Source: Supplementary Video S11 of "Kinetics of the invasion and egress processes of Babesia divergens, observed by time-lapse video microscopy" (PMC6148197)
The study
The authors film live Babesia divergens (Bd Rouen 1986 strain), a parasite that multiplies inside red blood cells, in asynchronous cultures with human A+ erythrocytes, to describe how parasites and host cells behave during entry and exit.

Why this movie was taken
It is one of a series following erythrocytes that contain different parasite stages. Here the stage is a paired pyriform (two attached pear-shaped sister cells). Parasite mitochondria are labelled with MitoTracker Green (green); erythrocyte plasma membranes are labelled with the lipid dye PKH26 (red); both are overlaid on a grey bright-field image in a single panel. Cells are in suspension at 37 °C and 5% CO2, filmed on a confocal microscope with a 63x oil objective. One frame every 0.753 s; the printed clock runs from 0.000 to 82.830 s. No scale bar is seen in the frames supplied; uninfected erythrocytes average about 8.2 µm across in this study.

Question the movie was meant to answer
How do the paired parasites and the erythrocyte containing them behave over time, in position, shape and size?

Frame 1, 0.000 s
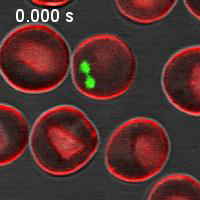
Babesia divergens lives inside the human erythrocyte, feeding on its contents and dividing there. Other work shows that the parasite soon loses the vacuole it enters in and lies directly in the host cytoplasm. Division of one parasite gives two pear-shaped sisters, the paired pyriform, which may later leave to invade new cells or divide again. Mature erythrocytes have no mitochondria, so MitoTracker Green picks out the parasites, though it marks their mitochondria rather than their full outlines. PKH26 sits in the host membrane and reports its shape and continuity. The movie asks whether the pair moves, separates or deforms its host within about 83 s.

At the start, one erythrocyte holds two mitochondrial masses about 2 µm apart, tapering toward each other with a faint link, as expected for sisters still attached at their narrow ends. The pair lies off-centre, near the host membrane. That membrane is continuous and nearly circular, and the cell is about as wide as its neighbours, so nothing indicates egress. The neighbours show a strong central PKH26 patch, probably the dimple membrane crossing the focal plane. The infected cell's patch is much weaker, perhaps because the host is less biconcave, although tilt or focal height could also explain it.

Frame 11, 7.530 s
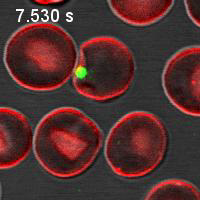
The paired parasites turn inside their host, and the erythrocyte then deforms around them. One sister's MitoTracker signal fades within about 4 s while the other stays bright, most simply because the pair tilts and that sister leaves the optical section; dye loss is less likely to affect just one, and no parasite appears outside. The host's width and faint interior PKH26 patch change little up to about 6 s, so the pair probably moves within the host rather than being carried by its tumbling.

The visible sister reaches the host's edge by about 6 s, and between 6.8 and 7.5 s the membrane beside it folds inward. In the same step the interior PKH26 patch fades by about half and the middle of the cell darkens, as expected if the dimple is lost and the cell thickens. MitoTracker overlaps PKH26 at the fold, indicating close apposition, not proven crossing. The neighbouring erythrocyte had already pressed on this side, but the host membrane draws away from it as the fold forms. In other infected cells of this study the same fold appears on a side that no neighbour touches, so force from the parasite is the likelier cause. In B. divergens most exits begin with such a deformation, and blocking parasite actin abolishes it [PMC12872469]; this movie does not show the motor. The erythrocyte shows no clear rupture.

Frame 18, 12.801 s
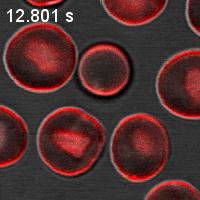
The erythrocyte is changing from a flattened, folded cell into a compact round one. The inward fold relaxes by about 10.5 s, and the outline narrows by about 20%, fastest between 10.5 and 12.0 s, then levels off at roughly 6 µm across while its neighbours keep their size. A disc drawing up into a sphere would do this without losing volume, and its extra thickness would also explain the new dark bright-field rim. In B. divergens, rounding lasting a few seconds is known to accompany permeabilization of the host membrane [PMC12872469], so ions and water may already be crossing it; loosening of the cytoskeleton could contribute. Haemoglobin does not clearly leave yet, because the interior stays about as dark as before until 12.0 s. The fold opens while the neighbour still touches, so simple contact does not explain it.

The visible sister stays against the membrane, its MitoTracker spot shrinking and then almost vanishing between 11.3 and 12.0 s, leaving only a faint trace. It probably moved out of the optical section. No parasite appears outside and PKH26 forms a closed ring, so egress is not shown, though exit above or below this plane cannot be excluded.

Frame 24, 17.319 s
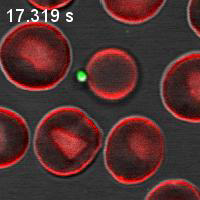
The erythrocyte loses its haemoglobin and the paired parasites come out beside it. The interior lightens steadily from about 13 s and has lost more than half of its darkness by 17.3 s, while the neighbours stay as dark as before and the host keeps its width. The membrane must therefore be open or leaky from about 13 s, about 2 s before any parasite is seen outside.

At 13.6-14.3 s two pale, unlabelled bodies about 2 µm apart lie within the host outline. At 15.06 s a MitoTracker-positive body is outside while the second overlaps the host's edge in line with it, and at 15.8 s the leading body is farther out, about 2.2 µm ahead of the trailing one at the membrane. From 16.6 s a compact body rests against the outer surface and none is seen within the outline; the second sister may lie behind it. Two readings fit. The pair may thread out through this side, one sister behind the other, between 15 and 16.6 s. Or it may already have left above or below the plane at about 12-13 s, when its mitochondria vanished and the interior began to pale, and then swung around the host into view.

The PKH26 ring stays closed and round, so exit is probably through a small opening that closes or lies outside this section, rather than by bursting. The earlier rounding now looks like part of egress.

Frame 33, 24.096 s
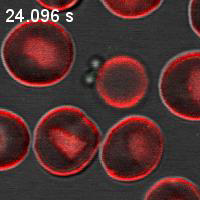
Both sisters are now clearly outside the erythrocyte. The second body, unresolved at 17.3 s, appears beside the first by 18.1 s, and the two stay about 2 µm apart, much as they were inside the host. They probably remain joined or held side by side, though no bridge is resolved.

The pair does not swim away. It stays against the host's outer surface and shifts by roughly 20° around it while the host drifts about 1.5 µm, so adhesion or a membrane tether probably carries them together. Mitochondrial signal is strong in only one sister at 18.1 s, dims by 19.6 s and is then almost absent from both, while their bodies persist in bright field. The mitochondria have most simply left the thin optical section; loss of membrane potential or dye is possible but unproven.

The host keeps its size and closed PKH26 ring. Its interior matches the surrounding medium rather than its darker neighbours, which strengthens the case for haemoglobin loss, leaving a resealed or locally open ghost.

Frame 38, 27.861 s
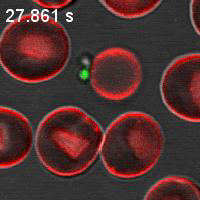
The freed sisters still have labelled, functioning-looking mitochondria and remain attached to the ghost while rocking beside it. MitoTracker returns weakly in one sister at 24.8 s, in both at 25.6 s, then only in the other, nearly vanishes at 27.1 s and is bright in that second sister at 27.9 s. Such rapid return rules out lasting dye loss and makes a collapse of membrane potential unlikely; each mitochondrion is probably passing through the thin optical section as the pair tilts. The sisters' apparent spacing shortens from about 2 to 1.5 µm late on, which fits tilt, although slight drawing together is possible.

The erythrocyte drifts about 1.2 µm and the pair travels with it, turning roughly 15-20° on its own axis. Adhesion or a tether remains likely; Brownian motion or parasite motility could drive the rocking. The ghost stays round, pale inside and closed in PKH26, with no further collapse, and neither sister contacts a new erythrocyte.

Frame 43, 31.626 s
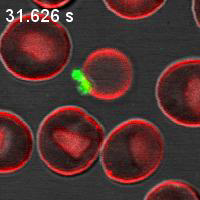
The sisters settle closer against the ghost and come into focus together, still apparently joined. MitoTracker broadens first in the already bright sister, then rises steadily in the other from 28.6 s until both are strong. A labelled bridge is visible from about 29.4 s, so the mitochondria may reach into the attached narrow ends, although blur could fill so small a gap. Spacing returns to nearly 2 µm, which favours tilt over drawing together earlier.

The pair shifts 25-30° around the ghost, mostly after 30.1 s, and its long axis turns by a similar amount, staying nearly parallel to the membrane. A pair fixed to a rotating ghost would do this; parasite gliding would too. By 31.6 s one sister's MitoTracker overlaps PKH26 and the membrane there looks flattened and fainter, suggesting tight adhesion. Apical re-entry is not shown, as both bodies remain outside the interior. The ghost otherwise stays round and pale.

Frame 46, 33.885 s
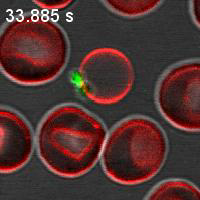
The freed pair stays attached to the ghost and has almost stopped moving around it, shifting only about 5° compared with the earlier 25-30°. At 32.4 s both mitochondria are bright and taper toward a narrow waist, the clearest sign yet that the sisters are still joined at their narrow ends. The waist overlaps PKH26, so the junction probably lies against the ghost membrane, which remains locally flattened.

The sister with the flattened membrane beside it then loses most of its MitoTracker signal by 33.9 s, leaving a dark profile that partly overlaps the ghost's edge. It may lie above or below the membrane or indent it; re-entry is not shown. The neighbours' dimples and rims change together, so the focal height is shifting and explains much of this fading. Focus drift may also have contributed to earlier flicker that I ascribed to tilt.

The ghost looks about 10% wider and its PKH26 ring sharper, most simply because the section now lies nearer its equator; swelling is less likely. It remains pale.

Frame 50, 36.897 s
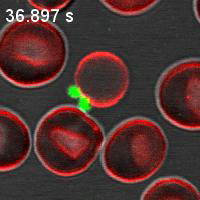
The freed pair moves around the ghost and, by 36.9 s, one sister touches a neighbouring erythrocyte, its first clear contact with a possible new host. Its position barely changes until 35.4 s, then shifts about 15-20° around the ghost in 1.5 s, with its long axis turning to stay nearly parallel to the membrane. The ghost drifts toward the same neighbour, so passive rotation and drift could produce this contact; gliding is possible but not shown. The neighbour is not visibly deformed by it, since its flattened shoulder was already present, so neither firm attachment nor invasion can be claimed.

Both mitochondria recover strong MitoTracker signal by 34.6 s and stay bright, supporting a focus effect for the last fading. The sister that had overlapped the ghost's edge now lies wholly outside and the flattened membrane rounds up again, which argues against re-entry. The sisters remain about 2 µm apart and probably joined, with their narrow junction against the pale, closed ghost.

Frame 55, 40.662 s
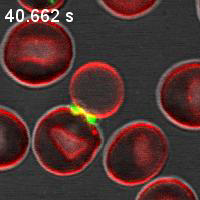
The paired parasites swing into the gap between their ghost and the neighbouring erythrocyte, so both sisters now lie at the new cell's surface rather than one. Until 39.9 s they move only about 5° around the ghost, with one sister keeping contact. In the next 0.75 s the ghost shifts about 1 µm toward the neighbour and the pair turns a further 15-20°, staying parallel to the ghost membrane. Because ghost and pair move together, rolling or drift explains this as well as gliding; adhesion at the contact could also draw the ghost in.

The sisters' spacing shortens to about 1.5 µm at 39.9 s and returns to 2 µm, again fitting tilt of a joined pair. Their MitoTracker profiles then become thinner, with a narrow bridge overlapping PKH26, through close apposition, compression or refocusing. The neighbour's edge is hard to follow beneath them and may be shallowly indented, but no sister has entered it, so invasion is not shown. The ghost remains round and pale.

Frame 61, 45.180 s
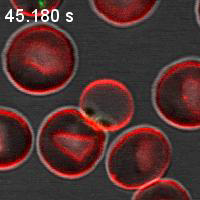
The erythrocyte ghost closes against the neighbouring erythrocyte, and the paired parasites leave the gap between them. The ghost moves about 2 µm overall, with its largest shift in the last 0.75 s, and the two host membranes now share a broad PKH26 contact where the neighbour's surface looks flattened or slightly concave. From 41.4 s dark parasite bodies begin to overlap the ghost's edge, and by 44.4 s both lie about 1 µm inside its outline, still about 2 µm apart and parallel to the contact.

The pair was most simply displaced above or below the contact, leaving the optical section: MitoTracker thins, persists mainly in one stretch until 43.7 s, then almost disappears while the bodies remain visible in bright field. Indentation of the slack ghost is another possibility, and re-entry cannot be excluded in one plane. Compression, drift or active parasite movement could each drive this. No sister appears inside the neighbour, so its contact with the pair has not become visible invasion.

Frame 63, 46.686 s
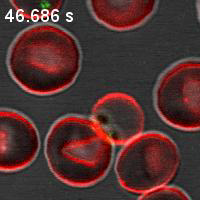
The ghost is carried about 2 µm with the surrounding cells, which themselves drift about 1 µm, and comes to touch a second erythrocyte while keeping its broad, flattened PKH26 contact with the first. Shared flow explains much of this, and rolling over the first neighbour could supply the rest.

The paired parasites travel with the ghost. Their dark bodies stay within its outline, still about 2 µm apart, and their axis turns about 20°, remaining roughly parallel to the contact. This suggests they are still joined and held to the membrane, but not whether they lie above, below or inside the ghost. Weak MitoTracker signal returns beside one sister by 46.7 s, again fitting movement through focus rather than mitochondrial failure.

In the last 0.75 s, the first neighbour's dimple reorients and its PKH26-lined fold extends toward the contact. Cell rotation, focus change or pulling at an adhesive contact could cause this. Neither neighbour shows a parasite inside, so invasion remains unproven.

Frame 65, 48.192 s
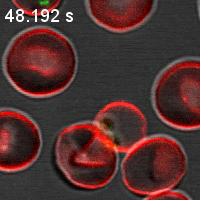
The first neighbouring erythrocyte deforms strongly where the ghost and paired parasites press on it. Its dimple narrows and reshapes into PKH26-lined folds, one reaching the contact, while its outline shrinks about 10% in width. By 48.2 s its far side looks blurred and shadowed, suggesting the cell is tilting or buckling. The other erythrocytes keep their dimples and rims, which weakens the focus change I offered for this fold. Pulling through an adhesive contact is plausible, and in related parasites merozoite contact can deform the target cell before entry; rotation of a disc pinned at one edge, pushed by drift, could look the same.

The parasites travel about 1 µm with the ghost and neighbour, stay roughly 2 µm apart, and turn about 10°, so they probably remain joined and attached. One body now lies closer to the contact, where faint MitoTracker overlaps PKH26. No parasite appears inside the neighbour, so deformation is shown, but invasion is not.

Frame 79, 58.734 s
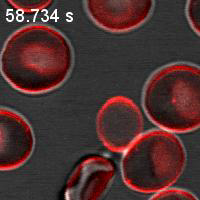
The neighbouring erythrocyte turns edge-on, mostly between about 51 and 53.5 s, showing its dimple in profile, then holds that pose. One end stays beside the parasites while the broad contact with the ghost opens into a narrow gap. This favours rotation about an adhesive point over the pre-entry deformation I considered, although the cell remains folded and parasite pulling is not excluded.

The parasites shift into that gap. MitoTracker becomes strong in one sister at 49.7 s, and at 51.2 s both are bright and in focus together, about 2.4 µm apart. One is tucked against the ghost and the other lies between the ghost and the neighbour, so both are outside the ghost's outline, which argues against the re-entry left open earlier. They lie as far apart as at any clear view so far, which could mean that the pair lies flat in the section or that its waist is stretched; no bridge is resolved. One sister then loses its label, and the ghost membrane curves in beside the other at 52.0-52.7 s. At 53.5 s a pale body sits about 2 µm from the labelled one, and two similarly spaced bodies remain after the label vanishes by 55 s, so they are probably the still-paired sisters out of focus. Only one is distinct at the end. Another infected cell retains MitoTracker until at least 57.2 s, which argues against general dye loss.

The ghost becomes oval, perhaps pulled at its contacts. Invasion is still not visible.

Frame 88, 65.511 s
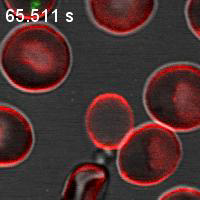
The paired parasites now seem to bridge the ghost and the edge-on neighbouring erythrocyte, rather than lying along the ghost membrane as before. The second body, indistinct at 58.7 s, is visible again from about 60.2 s. One sister sits beside the ghost and the other close to the neighbour's end, roughly 1.3-1.5 µm apart, so they are probably still joined and tilted.

Between 58.7 and 61.7 s the neighbour draws away and the gap opens to nearly 2 µm, yet the pair keeps spanning it. Adhesion at both ends would explain this and the neighbour's held pose, though chance crowding by drift could look similar.

MitoTracker flares in the sister nearer the neighbour at 63.3 s and is almost gone by 65.5 s, while another infected cell stays labelled, again favouring movement through focus over mitochondrial failure. The neighbour keeps its fold but shows no new indentation or internal parasite, so attachment is plausible and invasion is not shown. The pale ghost remains oval and closed, still pressed against the second erythrocyte.

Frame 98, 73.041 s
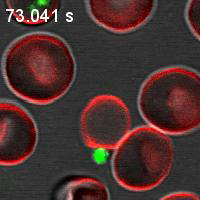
The freed pair stays with its ghost while the edge-on neighbouring erythrocyte turns and drifts away, leaving more than 1 µm of clear medium by 71.5 s. The parasites do not follow it and it shows none inside, so the two-ended adhesion I proposed at 65.5 s was weak, brief or simply crowding.

By 67.0 s the sisters lie side by side along the ghost again, about 1.5 µm apart. MitoTracker is bright in one sister at 67.8 s, in both at 68.5 s, faint in both at 69.3 s, then bright mainly in the other at 70.8 s. At 71.5 s the two merge into one rounded, strongly labelled body. They separate into two labelled bodies only about 1.2 µm apart at 72.3 s, then overlap again at 73.0 s with a small pale edge showing. Both sisters therefore keep labelled mitochondria, and the pair probably rocks so that one sister repeatedly covers the other; separation is not shown.

The ghost's membrane flattens above the parasites and forms a PKH26-rich corner at 69-71 s, as local pulling on a slack membrane would do, though the ghost's contact with the second erythrocyte may also shape it. It remains pale and closed.

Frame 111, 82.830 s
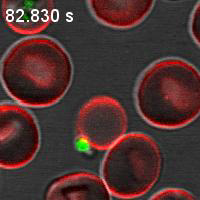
The paired parasites end the movie outside the erythrocyte, still close together and held to the ghost, without visibly invading a new cell. The second sister re-emerges from 74.5 s and carries clear MitoTracker at 75.3 s. At 78.3 s the label marks two bodies about 1.4 µm apart, supporting overlap through tilt rather than loss of one parasite. From 79 s the sister nearer the second erythrocyte is the brighter, then their signals merge, and by 82.8 s one sister is bright against the ghost and the other pale beside it. They are probably still joined, though no bridge is resolved.

The pair shifts about 20-25° around the ghost, away from the second erythrocyte, and the ghost's flattened membrane rounds up behind it. This fits local pulling at the attachment better than the neighbour's contact, which persists. Gliding or passive ghost rotation could drive the shift. MitoTracker overlaps PKH26 at the end, showing close apposition rather than re-entry.

Egress has left a smaller, pale ghost with a closed ring in this plane, probably through localised membrane opening rather than complete disruption.

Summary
Babesia divergens grows inside the haemoglobin-rich human erythrocyte, divides into paired sisters, and must leave to reach new cells. At 0 s the pair lies inside an intact host, near its membrane. One sister reaches the host's edge, and between 6.8 and 7.5 s the membrane beside it folds inward. The fold relaxes by about 10.5 s as the host rounds up and narrows by about 20%, levelling off at 12.0 s. Its interior then pales from about 13 s, as haemoglobin leaves. The parasites first appear outside at 15.1 s and neither is seen within the outline from 16.6 s, but they may have left out of the plane at about 12-13 s. The host does not burst but remains a closed PKH26 ring, a pale ghost probably opened locally.

The freed sisters stay close together, probably joined, and ride on or move around the ghost. They touch a neighbouring erythrocyte from 36.9 s. That cell folds strongly at 46.7-48.2 s, turns edge-on by 53.5 s and drifts free by 71.5 s. At 82.8 s the pair is still on the ghost, with no visible invasion.

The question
The movie answers it partly. Position is clearest: the pair is inside the host at 0 s, clearly outside from 18.1 s, and still on the ghost at 82.8 s. The host's changes are also clear: it folds, becomes rounder and narrower, then pales, and later turns oval (58.7 s). Its narrower outline does not establish a smaller volume, because a disc can become a sphere.

The parasites' own shape and size are poorly resolved. MitoTracker labels mitochondria, and its signal changes with tilt and focus. Sister spacing ranges from about 1.2 to 2.4 µm in projection, mostly 1.5-2.2 µm, with no proven separation. One optical plane cannot show the exit opening, fix the moment of exit or distinguish gliding from passive transport.

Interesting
First, the host folds, rounds up and only then loses its haemoglobin, behind a closed ring. In B. divergens, deformation by the parasite, then rounding with permeabilization, then escape is a known order [PMC12872469], and this cell fits it. I am confident of the order of host changes, less so of when the pair crossed the membrane, and whether the opening reseals is a guess. Fast 3D imaging with haemoglobin absorption, and dextran added before or after exit, would test opening and resealing.

Second, the sisters leave without visibly separating and remain on the ghost for over 65 s. They may share a bridge or be tethered by host membrane, which could delay invasion. Attachment is well supported; its basis is a guess. A parasite membrane label, electron microscopy and actin inhibitors applied after exit could separate bridge, tether and motility.

Third, the neighbour folds and rotates at the parasite-ghost contact, then escapes. B. divergens merozoites deform a target cell for several seconds before entry [PMC12872469], so this could be an abortive invasion attempt, or merely drift against an adhesive ghost. My confidence in parasite action is low. Calcium imaging, invasion inhibitors and parasite-free ghosts as controls would help.

